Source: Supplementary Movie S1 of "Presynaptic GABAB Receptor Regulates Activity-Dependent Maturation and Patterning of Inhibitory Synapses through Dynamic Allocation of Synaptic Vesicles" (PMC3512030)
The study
The authors image axons of GABA-releasing basket interneurons (PV neurons) in cultured slices of mouse cortex, and use drugs and single-cell genetic changes to test what presynaptic GABA-B receptors do as inhibitory synapses form.

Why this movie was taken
It is part of the basic description of developing axons, with no drug treatment or gene deletion mentioned. A neuron was gene-gun transfected at about equivalent postnatal day 14 and imaged live by two-photon microscopy at day 18. TdTomato (red) fills the cell and shows axon shape, including swellings called boutons. Synaptophysin-GFP (green) marks synaptic vesicle pools; overlap looks yellow. There is one merged panel, a short stretch of axon branch bearing boutons. Each frame is a maximum projection of a Z-stack, taken every 20 s; the printed clock runs from 0 to 780 s. No scale bar is given.

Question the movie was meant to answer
How do the vesicle marker and the axon's shape behave over minutes along a developing axon, and how do the two signals relate?

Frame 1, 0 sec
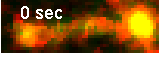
A developing basket interneuron has extended this axon branch through slice cortex, and the stretch in view is a thin shaft linking two swellings. In mature cortex such swellings are boutons that release GABA onto the cell bodies and proximal dendrites of pyramidal cells. Newly made vesicle precursors reach boutons along axonal microtubules on kinesin motors, whereas recycling vesicles shared between neighbouring boutons move largely with actin in hippocampal neurons [PMC7578807]. In hippocampal slices, inhibitory boutons can appear, disappear and reappear at fixed places along the axon [PMC3693093]. Presynaptic GABA-B receptors, which act through Gi/o proteins to lower calcium entry and release, are the study's candidate regulator, but this movie tests the untreated behaviour: whether vesicle pools and axon shape change together over minutes.

At the start, the branch already holds its vesicles unevenly. One large bouton is packed with synaptophysin-GFP, consistent with an established vesicle pool, but both markers are saturated there, so small changes could be missed. TdTomato continues past this bouton across the line of the shaft, so it probably sits at a bend or branch point with more axon, and more vesicles, beyond the view. The smaller swelling at the other end has a weaker synaptophysin focus, perhaps a younger or less stable site. Between them TdTomato dominates, showing a shaft with little synaptophysin; its slight thickening near the large bouton could be a vesicle-poor varicosity. Faint synaptophysin specks along the shaft may be vesicles in transit or noise.

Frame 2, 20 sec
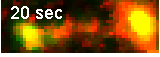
The smaller bouton appears to have gained vesicles within one 20 s interval. Its synaptophysin-GFP rises by about 70%, from a weak focus to a bright core with a vesicle-marker fringe on its outer side, while TdTomato there falls by about a fifth, so neither swelling nor a general return to focus explains the rise. Fast vesicle-carrying packets move at around a micrometre per second in hippocampal axons [PMC7578807], so delivery and capture in this time is plausible. No packet can be followed into the bouton, however, and its source is unknown; a small shift between the two markers' images could also contribute.

The shaft changes in the opposite sense near the large bouton: the TdTomato-rich thickening there has thinned and dimmed, while cytoplasm remains brighter closer to the small bouton. This weakens the earlier idea of a stable varicosity; mobile cytoplasm or membrane, or axon movement in depth, is likelier. The large bouton keeps its dense vesicle pool, though saturation could hide a modest loss. Later frames must show whether the small bouton retains its gain.

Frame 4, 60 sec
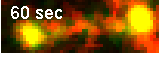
The small bouton keeps the vesicles it appeared to gain: its synaptophysin-GFP core stays bright at 40 and 60 s, which favours capture, or a pool already present but out of focus at the start, over a packet passing through. TdTomato now surrounds and overlaps that core more evenly, and the vesicle-marker fringe on its outer side has largely gone. That fringe was therefore probably slight movement or weak cytoplasmic signal, not a separate pool.

The shaft is less settled. The TdTomato-rich patch near the small bouton fades by 40 s while the mid-shaft brightens, and the cytoplasm flanking the large bouton narrows by 60 s, leaving a small patch with some synaptophysin beside it. These vesicles could be leaving or joining the large pool, but the patch is new in this frame and may be noise. The large bouton's saturated core persists, so the vesicle pools look steadier than the shaft between them.

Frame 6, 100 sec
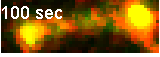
The shaft between the two boutons keeps changing while their vesicle pools hold. By 80 s TdTomato fills the shaft more fully on both sides of its middle. By 100 s it has dropped sharply at mid-shaft, where a faint, diffuse synaptophysin-GFP signal now stands out. This could be a small group of vesicles in transit, since vesicles shared between boutons must cross this segment. Much of the apparent shift, however, comes from the loss of TdTomato, and the signal appears in one frame only, so neither direction nor transport is established. Thinning of the shaft, or movement in depth, could explain the TdTomato loss.

The small patch beside the large bouton at 60 s no longer forms a separate focus, but synaptophysin along that part of the shaft stays at about twice its 40 s level through 100 s. The patch was therefore probably real vesicles that spread out beside the large bouton rather than noise, although whether they came from it is unknown. The small bouton retains its synaptophysin core through modest reshaping, further supporting a held pool rather than a passing packet; the large bouton's core remains saturated.

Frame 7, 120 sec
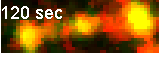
A third vesicle cluster has assembled on the shaft between the two boutons, and the axon has swollen with it. Where only diffuse synaptophysin-GFP lay at 100 s, a compact, bright synaptophysin focus now overlaps a local rise in TdTomato. Both markers rise together, so this is more than vesicles showing through dimmed cytoplasm. It could be a nascent bouton, in which arriving vesicles are held and their membrane and cytoplasm widen the shaft, or a large packet passing through; whether it stays will decide.

The small bouton's synaptophysin core is slightly weaker and the large bouton's saturated area slightly smaller, so either could have donated vesicles, but both changes are within earlier fluctuation. TdTomato also refills the shaft toward the large bouton with little synaptophysin, so cytoplasm can expand without vesicles. The diffuse signal at 100 s now looks more like real vesicles than noise, though axon movement in depth could still contribute.

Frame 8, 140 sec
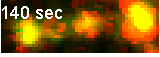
The new vesicle cluster between the two boutons is still there 20 s later, now within a rounder, more bouton-like swelling. Its synaptophysin-GFP peak is somewhat weaker and more spread out, and sits slightly nearer the large bouton, while TdTomato surrounds it more evenly. A fast packet would probably have left by now, so brief capture at a nascent bouton gains support, although two frames cannot separate this from a slow or paused packet.

The shaft between this swelling and the large bouton has lost most of its TdTomato, leaving faint mixed signal, as the large bouton's TdTomato envelope widens. Cytoplasm may have moved into the bouton as the shaft narrowed, but axon movement could produce the same pattern. The small bouton's synaptophysin core is brighter and now nearly saturated, so its dip at 120 s gives little support to the idea that it donated vesicles to the new cluster.

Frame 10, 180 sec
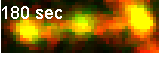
The new vesicle cluster between the two boutons has now lasted about 60 s and has gained vesicles. Its synaptophysin-GFP stays diffuse and modest at 160 s, then rises sharply by 180 s into a compact core. TdTomato does not rise to match, and synaptophysin exceeds it on one flank, so the vesicle pool is growing without comparable swelling. This favours repeated capture at a nascent bouton over one passing packet, and the dip at 140 s was not the start of its loss. The off-centre flank could partly reflect axon movement.

The shaft toward the large bouton refills with TdTomato by 160 s, before this rise, and by 180 s forms a continuous bridge carrying some synaptophysin. Vesicles may have crossed from the large bouton, but none can be followed and its saturated core would hide a small loss. The narrowing at 140 s was therefore brief, whether from cytoplasm shifting or axon movement. The small bouton keeps its pool.

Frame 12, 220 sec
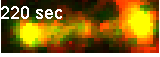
The vesicle cluster between the two boutons disperses within 20 s of its peak. By 200 s its synaptophysin-GFP core is gone, yet TdTomato still runs through that stretch as a continuous band, so loss of the axon from focus does not easily explain it. The vesicles have most likely left, and the site now looks like a transient stopping point, which corrects my earlier leaning toward a nascent bouton building its pool.

As the cluster disappears, synaptophysin rises in the shaft next to the small bouton, and by 220 s it remains there as a diffuse extension of that bouton. Vesicles may therefore have moved toward the small bouton, though spillover from its own pool is also possible, and gains in either saturated bouton would be hard to see. A weaker synaptophysin patch is back at mid-shaft by 220 s, while TdTomato toward the large bouton becomes patchy again. Vesicles and cytoplasm thus change on separate schedules here.

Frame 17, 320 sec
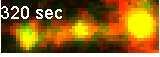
The small bouton swells with vesicles, then loses many of them, while a cluster reforms at the mid-shaft site. At 240 s its synaptophysin-GFP merges with the neighbouring shaft signal into one enlarged pool and mid-shaft is vesicle-poor, supporting movement toward this bouton. By 260 s that pool has contracted sharply and the adjoining shaft is TdTomato-rich with half its former synaptophysin. Over the same 20 s, synaptophysin reappears at mid-shaft and the large bouton's saturated area broadens by more than half. Vesicles may therefore have left the small bouton toward both neighbours. The mid-shaft signal then tightens into a small focus at 280 s, spreads at 300 s and condenses into a bright core by 320 s, while the small bouton only partly recovers and the large bouton shrinks back toward its earlier size.

This sequence fits vesicles being shared along the branch, although none can be tracked. The repeated return to about the same place suggests a preferred capture site, so my "transient stopping point" was too dismissive, and the small bouton's pool is less steady than I thought. TdTomato also falls in the small bouton at 260 s, so the bouton probably shrank as vesicles left, though axon movement could contribute.

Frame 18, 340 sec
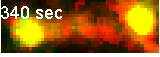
The small bouton has refilled as the mid-shaft cluster vanished, both within 20 s. Its synaptophysin-GFP core expands from a compact, partial recovery at 320 s to a broad saturated pool, while the bright mid-shaft core disperses to a trace. TdTomato still runs through the mid-shaft, so that stretch of axon has not simply left focus; the vesicles have probably moved. This is the second time loss of the mid-shaft cluster has been followed by enlargement of the small bouton, after 200 to 240 s, which strengthens the case for exchange between these sites. Some synaptophysin remains in the shaft adjoining the small bouton, as expected along such a route, but no packet is seen crossing, and the saturated large bouton could be a hidden source or sink.

TdTomato rises with synaptophysin in the small bouton, so it probably swells as it gains vesicles. The shaft toward the large bouton loses about half of its synaptophysin but keeps its TdTomato, showing that vesicles can leave a stretch of axon without its cytoplasm. Those vesicles could have joined either bouton, so mid-shaft was not the only possible supply.

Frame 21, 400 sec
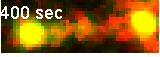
The small bouton holds its enlarged vesicle pool for a full minute. Its synaptophysin-GFP stays broad and saturated from 340 to 400 s, shrinking only slightly at the end, while synaptophysin in the adjoining shaft rises a little and TdTomato there falls. A few vesicles may be spreading out of the bouton at 400 s, but this is no large transfer. The pool is thus steadier here than at any time so far, showing that the same bouton can hold vesicles as well as lose them.

Mid-shaft carries little synaptophysin throughout. Its TdTomato is spread unevenly at 360 and 380 s and gathers into a discrete varicosity at 400 s, with only a small vesicle focus in it. Unlike at 120 s, the axon is locally swollen here without a large vesicle cluster, so a widening may outlast or precede its vesicles.

TdTomato toward the large bouton drops by 380 s and returns by 400 s, again with little synaptophysin. The large bouton's saturated area is only slightly smaller by 400 s, within its earlier fluctuation, so it gives no sign of supplying vesicles.

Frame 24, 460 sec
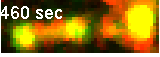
The mid-shaft site captures a large vesicle pool again, this time in a stretch of axon that had already swollen. At 420 s the TdTomato-rich varicosity broadens to more than its 400 s size with only moderate synaptophysin-GFP; by 440 s it holds a saturated core, still present at 460 s. Here the widening preceded the vesicles, answering the question left open at 400 s, and this repeated filling strengthens the case for a preferred capture site, perhaps a nascent bouton.

Both neighbours could have supplied it. The small bouton's synaptophysin core shrinks by more than half at 420 s, before mid-shaft fills, and remains smaller, while a mixed patch joined to the large bouton at 420 s loses about half of its peak synaptophysin as mid-shaft fills. My emphasis on exchange with the small bouton was therefore probably too narrow, though no packet can be followed.

By 460 s, TdTomato bridges the cluster to the small bouton but drops sharply toward the large one, where the cluster's flank is synaptophysin-rich. Vesicles may extend into thinned axon there, or the axon may have moved between channels or in depth.

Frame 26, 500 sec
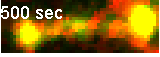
The mid-shaft site loses its large vesicle pool within 20 s, and the small bouton gains some over the same interval. By 480 s the saturated synaptophysin-GFP core at mid-shaft is gone, leaving a dimmer TdTomato swelling with a little synaptophysin, while the small bouton's saturated core broadens beyond its 460 s size. This is the third such pairing, after 200 to 240 s and at 340 s, but it is unequal: mid-shaft loses about half its signal and the small bouton's rises by only about a tenth. Saturation may hide part of that gain. A mixed synaptophysin patch between them at 480 s fits vesicles in transit, but none can be followed, and a compact focus in the shaft patch near the large bouton leaves open that some went the other way. Exchange with the small bouton therefore explains only part of this loss.

By 500 s a modest, diffuse pool returns to mid-shaft as the small bouton contracts somewhat, perhaps a partial return. TdTomato reappears on the large-bouton side of the site, so the drop there at 460 s was brief. The swelling outlasted most of its vesicles, suggesting that local axon shape is less labile than the pool it holds.

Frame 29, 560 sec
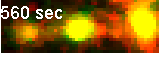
The small bouton gives up most of its vesicles as the mid-shaft site fills to its largest pool yet, both within the last 20 s. Its synaptophysin-GFP core is still saturated at 540 s but only a small, weaker focus by 560 s, while mid-shaft goes from vesicle-poor to a broad saturated cluster. This is the clearest sign yet of transfer from small bouton to mid-shaft, the reverse of the earlier refillings. A mixed synaptophysin patch extending from the large bouton into the shaft at 540 s is also gone by 560 s, so that bouton may have contributed; no packet can be followed.

TdTomato rises and falls with the vesicles at both sites, so the axon probably swells and shrinks with its load, although movement in depth could contribute to the small bouton's dimming. The mid-shaft swelling had collapsed to thin, irregular TdTomato by 520 s, so my claim that shape is less labile than the pool was too strong: widening can precede filling, as at 440 s, or accompany it, as here.

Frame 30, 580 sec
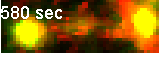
The mid-shaft site empties and the small bouton refills within 20 s, reversing the apparent transfer at 560 s. The saturated synaptophysin-GFP cluster at mid-shaft falls to a faint trace, while the small bouton grows from a weak focus to a broad saturated pool. This is the fourth such pairing, after 200 to 240 s, 340 s and 480 s, and here loss and gain are of similar size. The large bouton stays in place and the two sites change in opposite directions, so drift of the whole branch is unlikely, though local tilting in depth remains possible. The simplest reading is that much of one mobile pool shuttles between two capture sites, although no packet is caught crossing. The driving machinery is not shown: recycling vesicles in hippocampal axons travel in actin-dependent bouts of about a micrometre, whereas larger transport packets use microtubules [PMC7578807].

TdTomato again follows the vesicles: the mid-shaft swelling collapses to thin, irregular axon as the small bouton enlarges. TdTomato also falls along the shaft toward the large bouton, where synaptophysin was already low, so cytoplasm is lost from the whole middle of the branch or that stretch has moved in depth. The large bouton's saturated core is slightly smaller, within its earlier fluctuation.

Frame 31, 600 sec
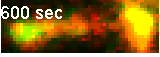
The small bouton loses cytoplasm and vesicles together, but in its core the vesicles stay packed. Over the whole bouton synaptophysin-GFP and TdTomato both fall by about a fifth, yet the core remains saturated with synaptophysin while its TdTomato drops by at least a third, so for the first time the vesicle marker clearly dominates that core. The adjoining shaft fills with TdTomato as far as mid-shaft, and its synaptophysin about doubles, strongest next to the bouton. Vesicles and cytoplasm have probably spread out along the axon while a dense remnant is held, although axon movement between channels could exaggerate the mismatch.

The mid-shaft site widens slightly without condensing a bright pool, so this is not another full exchange between the two sites; the spread stops short of it. It also limits my statement that TdTomato follows the vesicles: the coupling holds for the bouton as a whole but loosens within its core.

The large bouton's pool changes outline rather than clearly growing: it stretches toward the shaft on one side and along the axon that continues on the far side. Vesicles may be spreading in both directions from it, but no packet links it to mid-shaft.

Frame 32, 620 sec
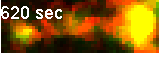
The small bouton and its adjoining shaft lose vesicles, but this time the mid-shaft site does not collect them. The bouton's synaptophysin-GFP contracts from a broad core to a small one, and the neighbouring shaft changes from mixed signal to dimmer, vesicle-poor TdTomato. Mid-shaft keeps only a weak mixed patch. The large bouton's saturated area broadens by about two fifths over the same 20 s, and its synaptophysin also extends along the axon on its far side, so vesicles may have crossed to it and beyond. They could also have moved out of focus, and saturation prevents any accounting. My picture of one pool shuttling between two sites was therefore too closed.

Synaptophysin and TdTomato again overlap in the small bouton's core, so the mismatch at 600 s was brief, with only a vesicle-marker fringe remaining. Toward the large bouton, the shaft gains both markers, synaptophysin in proportion even more than TdTomato and most of all close to the bouton. Vesicles and cytoplasm therefore rise together at this end of the branch as both fall at the other, although axon tilt in depth could also produce that pattern.

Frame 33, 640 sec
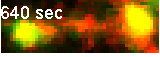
The small bouton regains a large vesicle pool within 20 s, this time without a full mid-shaft site to supply it. Its synaptophysin-GFP grows from a small core to a broad saturated one, whereas mid-shaft held only a weak mixed patch at 620 s and is now TdTomato-rich with little synaptophysin. That patch seems too small to account for the refill. The large bouton's saturated area shrinks over the same interval, reversing its broadening at 620 s, so vesicles may have gone there and back. They could also have returned from axon beyond the view, and no packet can be followed.

TdTomato rises in the small bouton too, so it probably swells again, but synaptophysin exceeds it along the flank facing the shaft, where vesicles may be packed more densely than the cytoplasm fills. So quick a recovery also makes it more likely that part of the loss at 620 s was the bouton tilting out of focus.

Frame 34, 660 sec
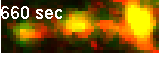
The small bouton empties while the mid-shaft site refills, both within 20 s, repeating the direction of transfer inferred at 560 s. The bouton's synaptophysin-GFP falls from a broad saturated pool to a dim core with a weak vesicle-marker fringe. Mid-shaft, vesicle-poor at 640 s, now holds a compact bright cluster, a gain similar in size to the small bouton's loss. The large bouton's saturated area is slightly broader, so it is not the obvious donor, although saturation hides its true content. Exchange between the small bouton and mid-shaft therefore remains a recurrent route, even though 620 to 640 s showed it is not the only one. No packet is seen crossing.

TdTomato falls in the small bouton and expands around the mid-shaft cluster, so the axon probably shrinks and swells with its load. In the shaft between mid-shaft and the large bouton, synaptophysin nearly doubles from a low level while TdTomato rises only slightly, so some vesicles have probably spread beyond the new cluster toward that side. Tilting in depth could contribute to these opposite changes.

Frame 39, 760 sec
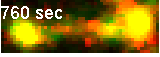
The mid-shaft site empties by 680 s, but the small bouton does not refill. The large bouton's saturated area grows by about a third over that step, so some of those vesicles may have gone there; others may have left the view. At 680 s TdTomato is also at its lowest in the small bouton, so a dip in depth may add to the loss. From 700 to 740 s, however, TdTomato again marks the small bouton and shaft, so loss from focus does not easily explain why both sites stay vesicle-poor.

Meanwhile vesicles build up at the other end. Synaptophysin-GFP in the shaft toward the large bouton rises step by step from 680 to 760 s, to nearly three times its starting level. The large bouton's pool bulges into that shaft at 740 s, and by 760 s the bulge has become a distinct bright cluster further out as the bouton's saturated area falls back. Vesicles have most likely moved out of the large bouton, the clearest sign that it can supply the branch.

At 760 s the small bouton abruptly regains a broad saturated pool, with TdTomato rising too, while mid-shaft stays vesicle-poor. Vesicles may have crossed in 20 s without pausing there, but none can be followed. My emphasis on small bouton–mid-shaft exchange was too strong: refilling can lag mid-shaft emptying by more than a minute, implying other stores.

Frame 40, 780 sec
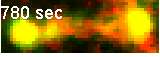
The small bouton keeps the large vesicle pool it regained at 760 s, and a second cluster gathers in the shaft beside it. There synaptophysin-GFP rises from weak, scattered signal to a bright patch, and TdTomato about doubles with it, so the axon has probably swollen around arriving vesicles. At the other end, the cluster beside the large bouton loses more than a third of its synaptophysin but keeps TdTomato: vesicles have probably left while cytoplasm stayed.

These opposite changes fit vesicles crossing the shaft toward the small bouton, as suggested at 760 s. However, the new cluster could also be spillover from that bouton, the lost vesicles could have rejoined the large one, and the middle of the shaft shows no packet.

Over 13 minutes the two boutons persist while the small bouton's apparent vesicle content varies more than threefold. Axon shape often follows that load, but only loosely. Movement in depth and saturation prevent a strict accounting.

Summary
A developing basket interneuron's axon keeps two boutons for 13 minutes, while synaptic vesicles and cytoplasm redistribute around them. The large bouton holds a dense synaptophysin-GFP pool throughout, though saturation hides its gains and losses. The small bouton varies more than threefold: weak at 0 s, broad from 340 to 400 s, nearly emptied at 560, 620 and 660–740 s, and large again at 760–780 s. Between them, vesicles repeatedly gather and disperse at roughly one mid-shaft site (120–180, 320, 440–460, 560 and 660 s), suggesting a preferred capture place that did not become a stable bouton here. Mid-shaft and small bouton change oppositely and by similar amounts at 340, 580 and 660 s; 480 s is unequal, and at 560 s mid-shaft gains more than the small bouton visibly loses. The large bouton also takes part: its saturated area broadens as the small bouton empties at 260 and 620 s, and at 740–760 s its pool bulges and sends a cluster into the shaft as the small bouton refills. Exchange is likely, but total vesicle signal outside the large bouton varies more than twofold, so the system is open to that bouton and to axon beyond the view.

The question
Partly. Synaptophysin-GFP pools grow, shrink, appear and disappear within 20–60 s, while the axon branch and its two main boutons persist. How tightly the signals relate depends on place. Frame-to-frame changes of the two markers correlate strongly in the small bouton (r = 0.80), moderately at mid-shaft (0.66) and weakly in the shaft near the large bouton (0.23); shared focus shifts or channel bleed-through could inflate these values. Vesicle clusters usually sit in swellings. Yet mid-shaft is swollen with only moderate vesicles at 420 s, before its pool arrives at 440 s, and the vesicle marker exceeds TdTomato in the small bouton's core at 600 s. Saturation of both markers, movement in depth and 20 s sampling prevent strict quantification or following transport. One branch cannot show what is typical: in the study's longer recording of wild-type PV axons, about two thirds of vesicle clusters never fell below half their peak over 13 minutes and about a tenth fell below a third, so most are steadier than this small bouton.

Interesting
1. Vesicles return to about the same mid-shaft place. Local scaffold, actin or a postsynaptic contact may hold them briefly, marking a possible nascent bouton. In hippocampal slices, inhibitory boutons that recur at one place over hours often carry synaptic markers, whereas fleeting ones mostly do not and probably reflect passing material [PMC3693093]. Confidence is moderate that the place is preferred, low that it is a synapse. Longer imaging with a labelled presynaptic scaffold and gephyrin would test whether it stabilises.

2. The small bouton often changes oppositely to mid-shaft and equally often to the large bouton (both r = −0.55 between frames), suggesting vesicles shared along the whole branch. Confidence is low to moderate, because the mid-shaft relation rests largely on a few transitions and tilting could mimic some changes. Photoactivating labelled synaptophysin in one bouton, with faster unsaturated volume imaging, would show where vesicles go. Recycling vesicles depend on actin for movement between hippocampal boutons, while other vesicle carriers need microtubules [PMC7578807], so disrupting each separately would show which moves here. In this study's movie captions, actin depolymerisation destabilises vesicle clusters in PV axons and polymerisation stabilises them, which makes actin the first candidate for holding these pools.

3. Swelling can precede vesicle filling (420–440 s), and vesicles can remain packed as the core's TdTomato signal falls (600 s). Cytoplasm or membrane may therefore be regulated separately from vesicle capture. Confidence is low, because channel mismatch could contribute. A membrane marker, simultaneous two-channel acquisition and cross-correlation over many boutons would establish the order; actin disruption could test the mechanism.

